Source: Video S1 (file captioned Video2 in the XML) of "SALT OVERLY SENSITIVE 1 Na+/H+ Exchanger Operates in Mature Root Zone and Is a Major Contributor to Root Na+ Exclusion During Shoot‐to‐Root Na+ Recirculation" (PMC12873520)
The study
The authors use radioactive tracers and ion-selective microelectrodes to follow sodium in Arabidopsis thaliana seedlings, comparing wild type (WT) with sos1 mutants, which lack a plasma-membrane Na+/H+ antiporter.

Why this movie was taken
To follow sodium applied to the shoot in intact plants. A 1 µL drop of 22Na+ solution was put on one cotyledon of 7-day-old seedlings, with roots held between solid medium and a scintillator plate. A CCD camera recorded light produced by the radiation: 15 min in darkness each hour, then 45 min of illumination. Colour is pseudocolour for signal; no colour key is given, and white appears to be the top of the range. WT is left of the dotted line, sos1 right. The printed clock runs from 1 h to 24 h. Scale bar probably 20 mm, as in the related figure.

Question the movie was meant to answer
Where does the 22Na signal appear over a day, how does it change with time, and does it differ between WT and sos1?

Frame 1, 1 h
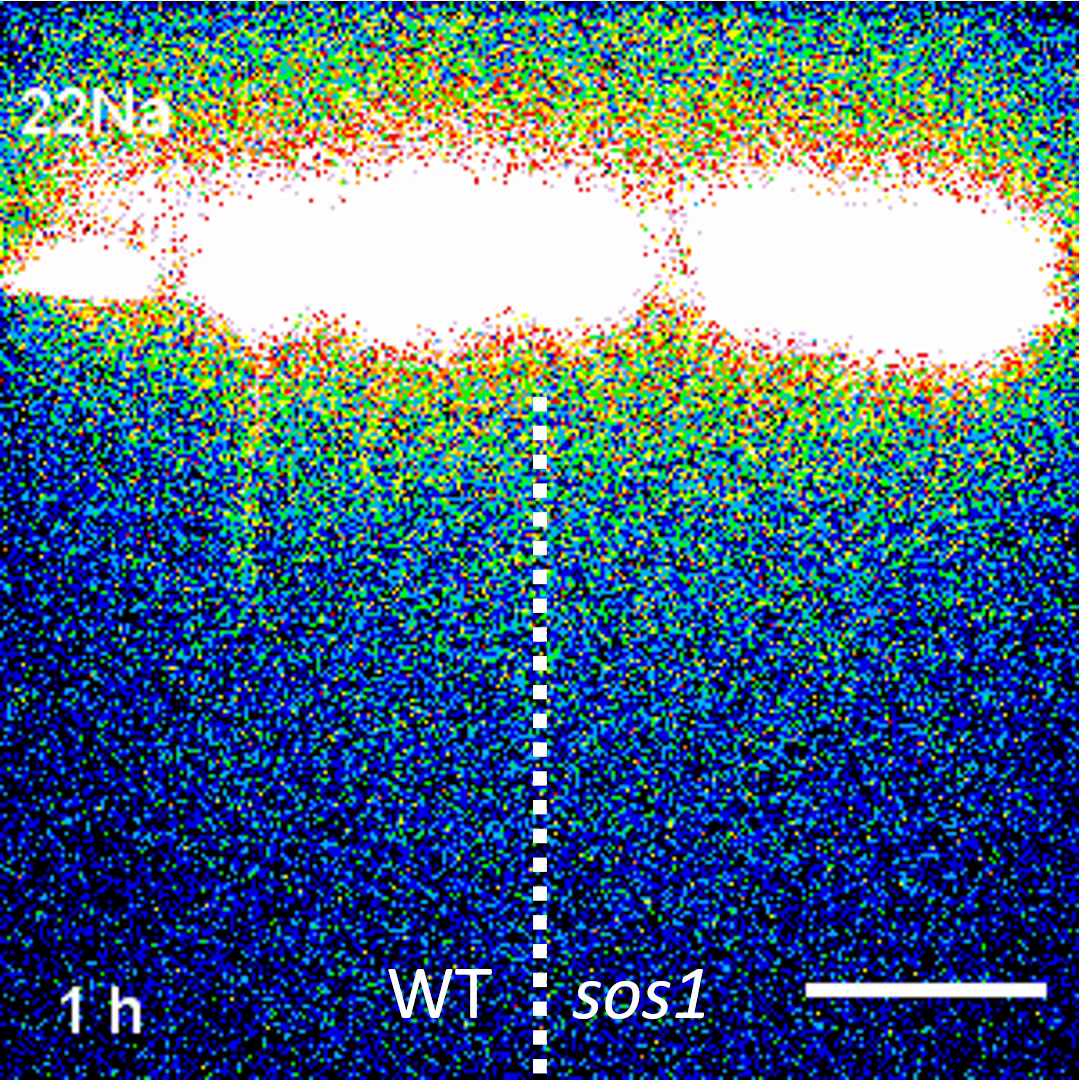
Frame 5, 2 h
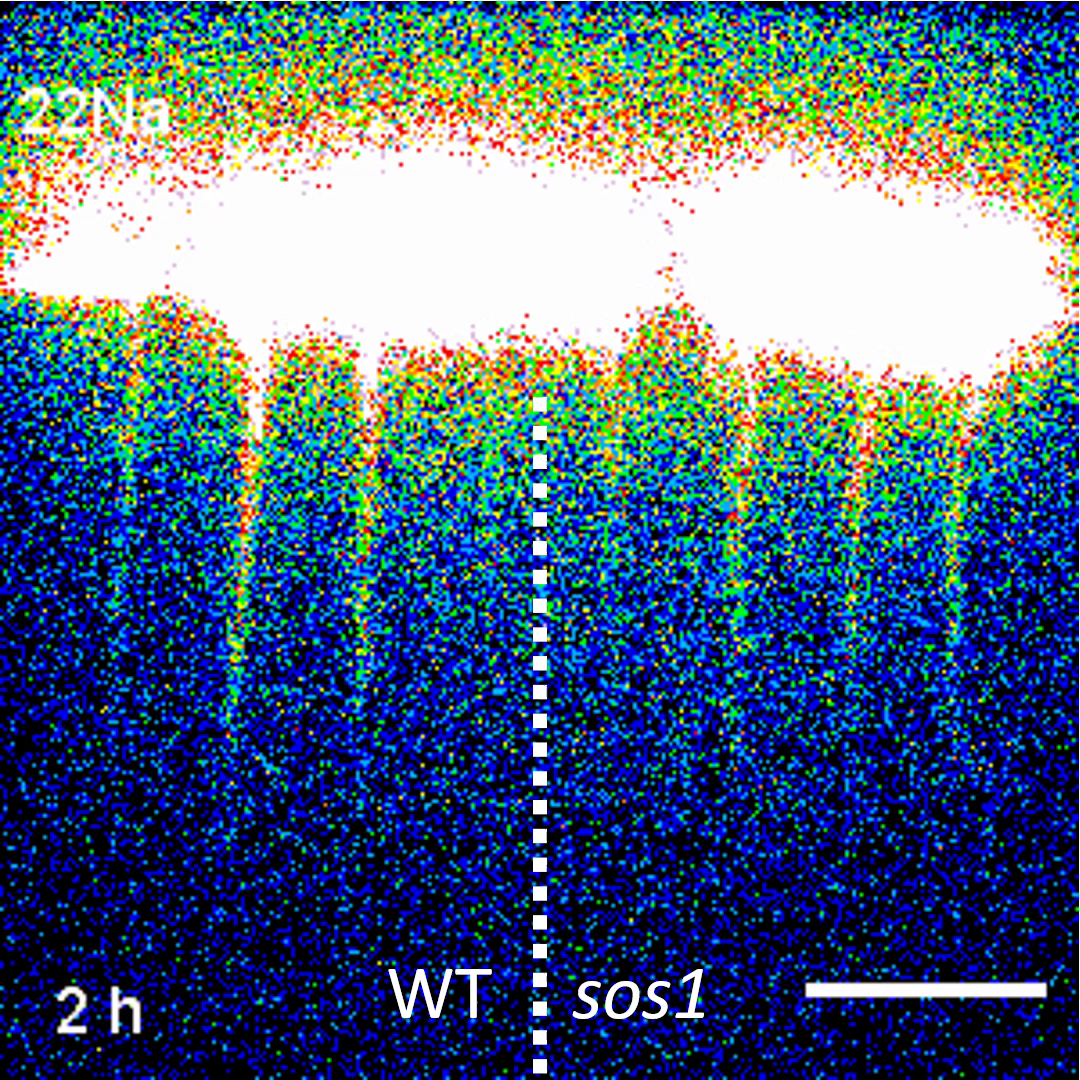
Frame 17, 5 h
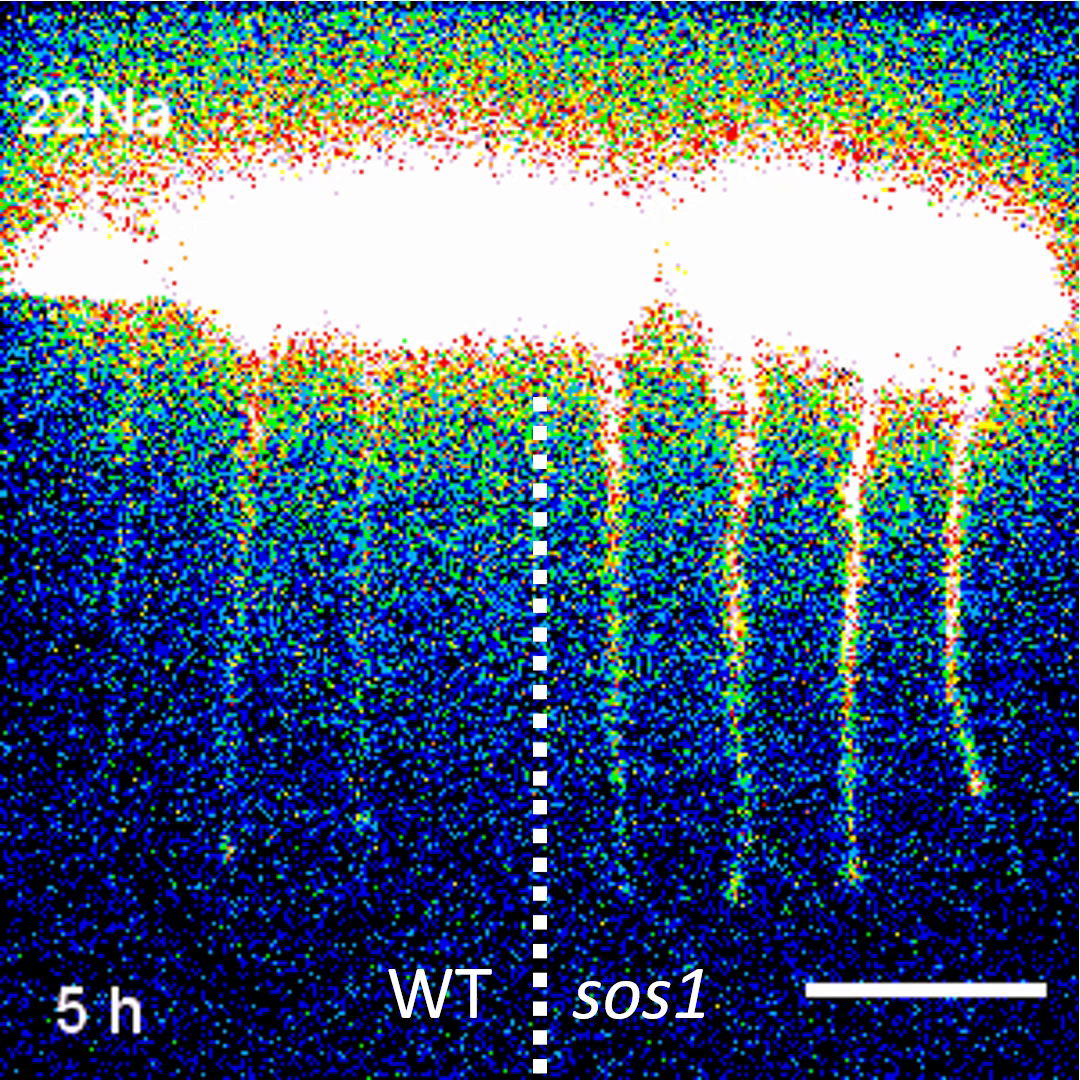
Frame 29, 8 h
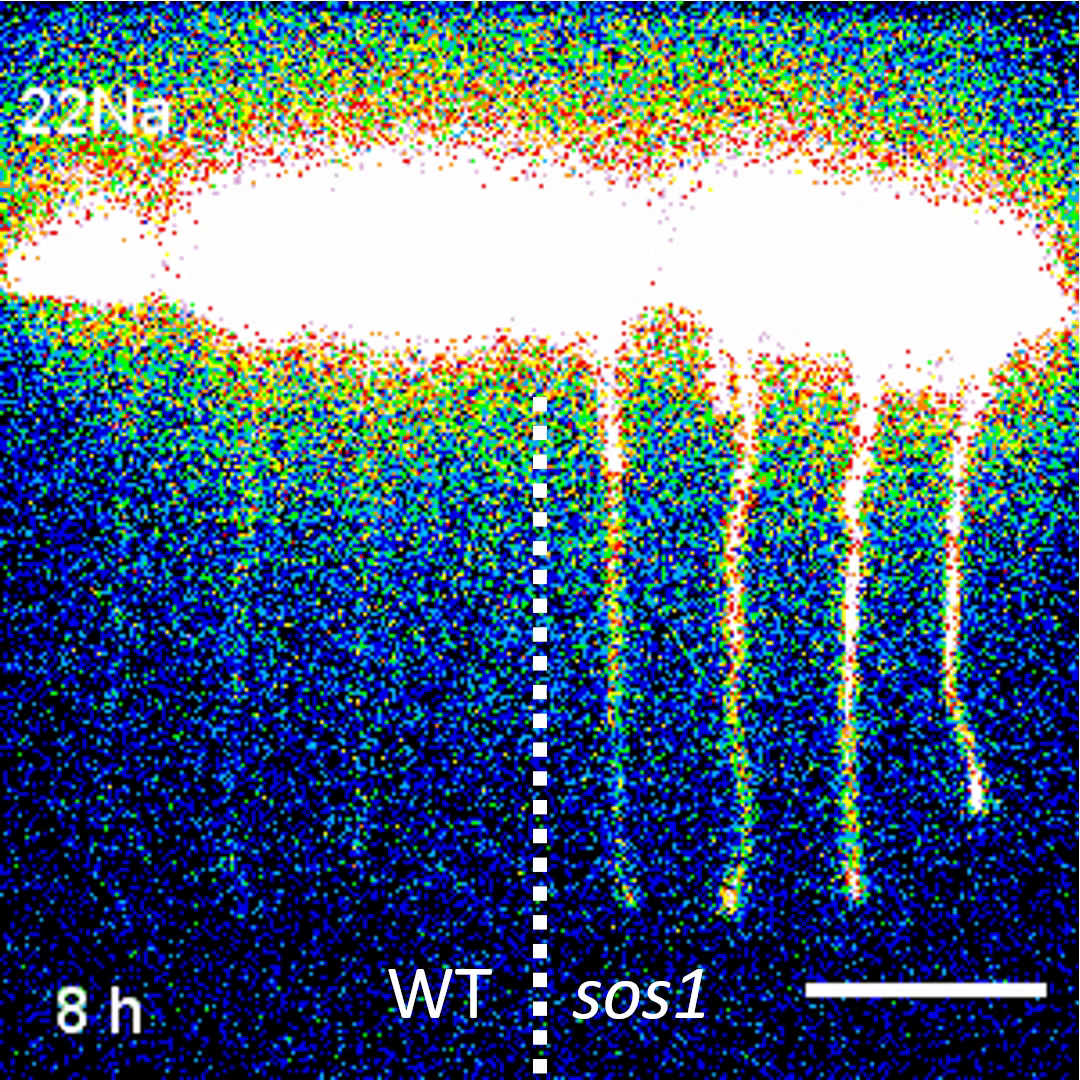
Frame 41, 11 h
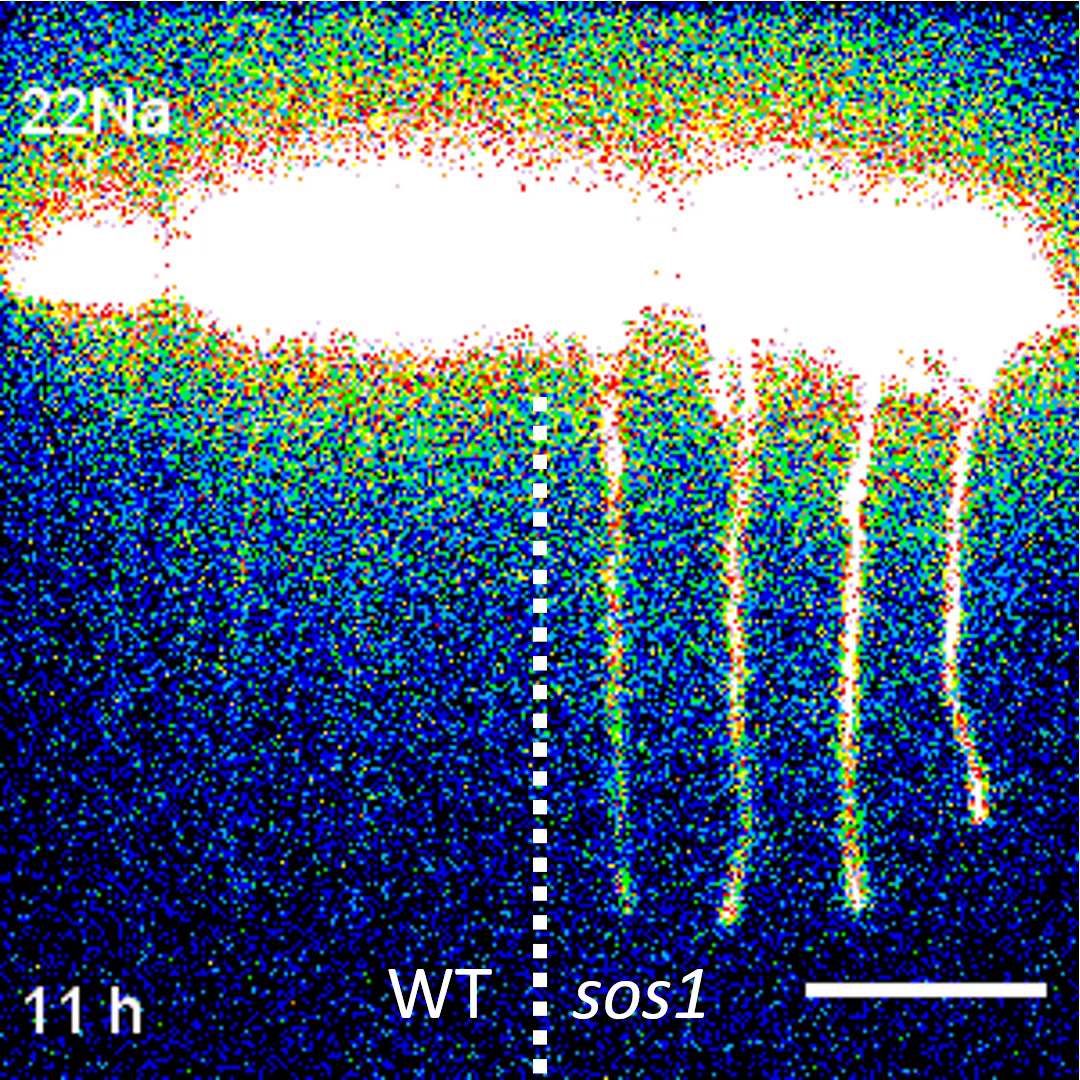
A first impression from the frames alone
WT roots empty from the shoot end first while their tips are still gaining. Seen: between about 3 and 5 h the upper WT tracks lose about half their signal while spots at two likely tips appear or strengthen; the tips fade only after 5-6 h. Inference: with continuing supply and uniform export, the part nearest the source should stay brightest. Emptying from the source end points to an interrupted input, or to strong retrieval in the upper root such as transfer into xylem. It does not fit removal mainly at the tip as the first step, even though SOS1 is known to be prominent at the root tip. This conflicts with a simple picture in which input continues and export alone rises.

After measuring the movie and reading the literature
Root tips fill while the root shaft empties
After a leaf is given radioactive sodium, two of three visible normal Arabidopsis roots lost about half the signal along their shaft within hours while the last few millimetres at the tip were still gaining, but why this happens was not tested.

What was not tested comes first. Nothing in the movie manipulates supply, export or xylem return, so the cause is inferred. The docx images, including Fig. S1 of this very experiment, could not be opened.

Sodium placed on a cotyledon travels by phloem to the root. WT roots then lose it, sos1 roots keep it. The first reader saw the upper WT root fade while tips brightened and inferred interrupted input or strong retrieval.

The colours behave like near-integer photon counts, so I counted. Of three visible WT roots, two (B, C) change in opposite directions: between 2-3 h and 5-6 h the upper root falls to 0.50 and 0.40 of its level while the last ~4 mm gains 31±9 and 17±8 counts. Root C's gain is only about 2 sigma, and root A shows no gain. In the reader's narrower 3-5 h window the tip gain is within noise, and the shank falls just as the top does in both bright roots. So the pattern is a late tip on a shank that empties together, not emptying from the shoot end.

In the other movie's seven WT roots, the tip holds its peak better than the top in four, two are level and one is opposite; tip and top mostly peak within an hour of each other.

Is input interrupted? sos1 roots gain ever more slowly in four of four, and five of seven WT roots in the other movie rise and fall as pulses at their own hours, which favours a declining supply. But sos1 delivery was still full when WT began to fall, and steady input with rising export fits the WT curve better (chi2 21.0, four parameters) than sos1-shaped input with constant export (35.3, three parameters). Export probably rises as well, as microelectrodes show. The movie does not separate the two.

The reader is right that removal mainly at the tip does not fit; the paper shows it better, with efflux at the mature zone, net influx at the apex, and 68% against 27% recovered in gel. The reader's list left out that cause. Tips also fill late in four of four sos1 roots, so the delay need not involve SOS1. Xylem return stays open, as the authors say.

What is left beyond the source (PMC12873520, opened) is modest: regional timing in single roots, and a caution that the fade may mix supply with export. Removing the treated cotyledon during the rise, with regional gel counts, would decide.

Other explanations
Steady input with export rising: about 25%. Fits WT best and agrees with microelectrode efflux rising to 6 h and, in the text, 12 h. Against: slowing gain in 4 of 4 sos1 roots and the unsynchronised pulses in Video1.
Steady input with constant export: excluded within this model (chi2 523).
Abrupt stop of input with little export: under 5%; tracer would stay, as in sos1.
Xylem retrieval as the main sink: under 10%. Fig. 3 recovers 95% in gel and 5% in root but leaves shoot return out of that balance; the shoot is saturated here. The authors call reloading an open question. Cannot be tested in this movie. Haze between WT roots hardly changes (0.83 to 0.86 counts/pixel), so the movie does not itself show the lost Na+ in gel.
Tip recapture of expelled Na+: possible contributor, about 20%, not exclusive; the authors suggest it for the apical influx.
Counting or display artefact: under 5% for the upper fall and B tip gain; about 10% for the C tip gain, which is near 2 sigma.

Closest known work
Nearest: PMC12873520 (source, opened). Same experiment and the main explanation: export from the mature zone, no net efflux at the apex. Left as new: only the hourly tip-versus-shaft timing in single roots, and the hint that supply also falls.
PMC4781850 (opened, passages): 24Na+ efflux about three times higher from distal than bulk WT root, SOS1-dependent; salinised roots, not phloem-fed; points the other way for the tip.
PMC12050389 (opened, passages): positron imaging of 22Na leaving Vigna marina roots by day; root-fed, not tip v shaft.
PMC7814562 (opened, passages): clinical PET of plant sodium; no matching result in the passages.
PMC6759596: abstract only. Nagata et al. 2023, cited by the source, was not found.

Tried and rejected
Top-down emptying: rejected, 2 of 2 bright roots lose shank and top alike at 3-5 h. Tip gain from 3 to 5 h alone: 1.6 sigma. Earlier claim that no rise in export is required: withdrawn as evidence, because rising export fits better. Step-like switch-on of export under steady input: poor for B+C (chi2 165) and B (106), but good for C alone (22.1, against 35.1 for sos1 input with constant export), so root C does not favour falling supply. Export rate poorly fixed: 2.9 to 5.9 per h, and at the fit's upper limit with D as input. Gel haze in this movie: no usable change; Video1 haze seen by eye only. First kinetic fit unstable, discarded. Root A and a possible fourth WT track too faint. Not run, because they need new experiments: cutting off the treated cotyledon, phloem block, xylem sap, regional gel counts.

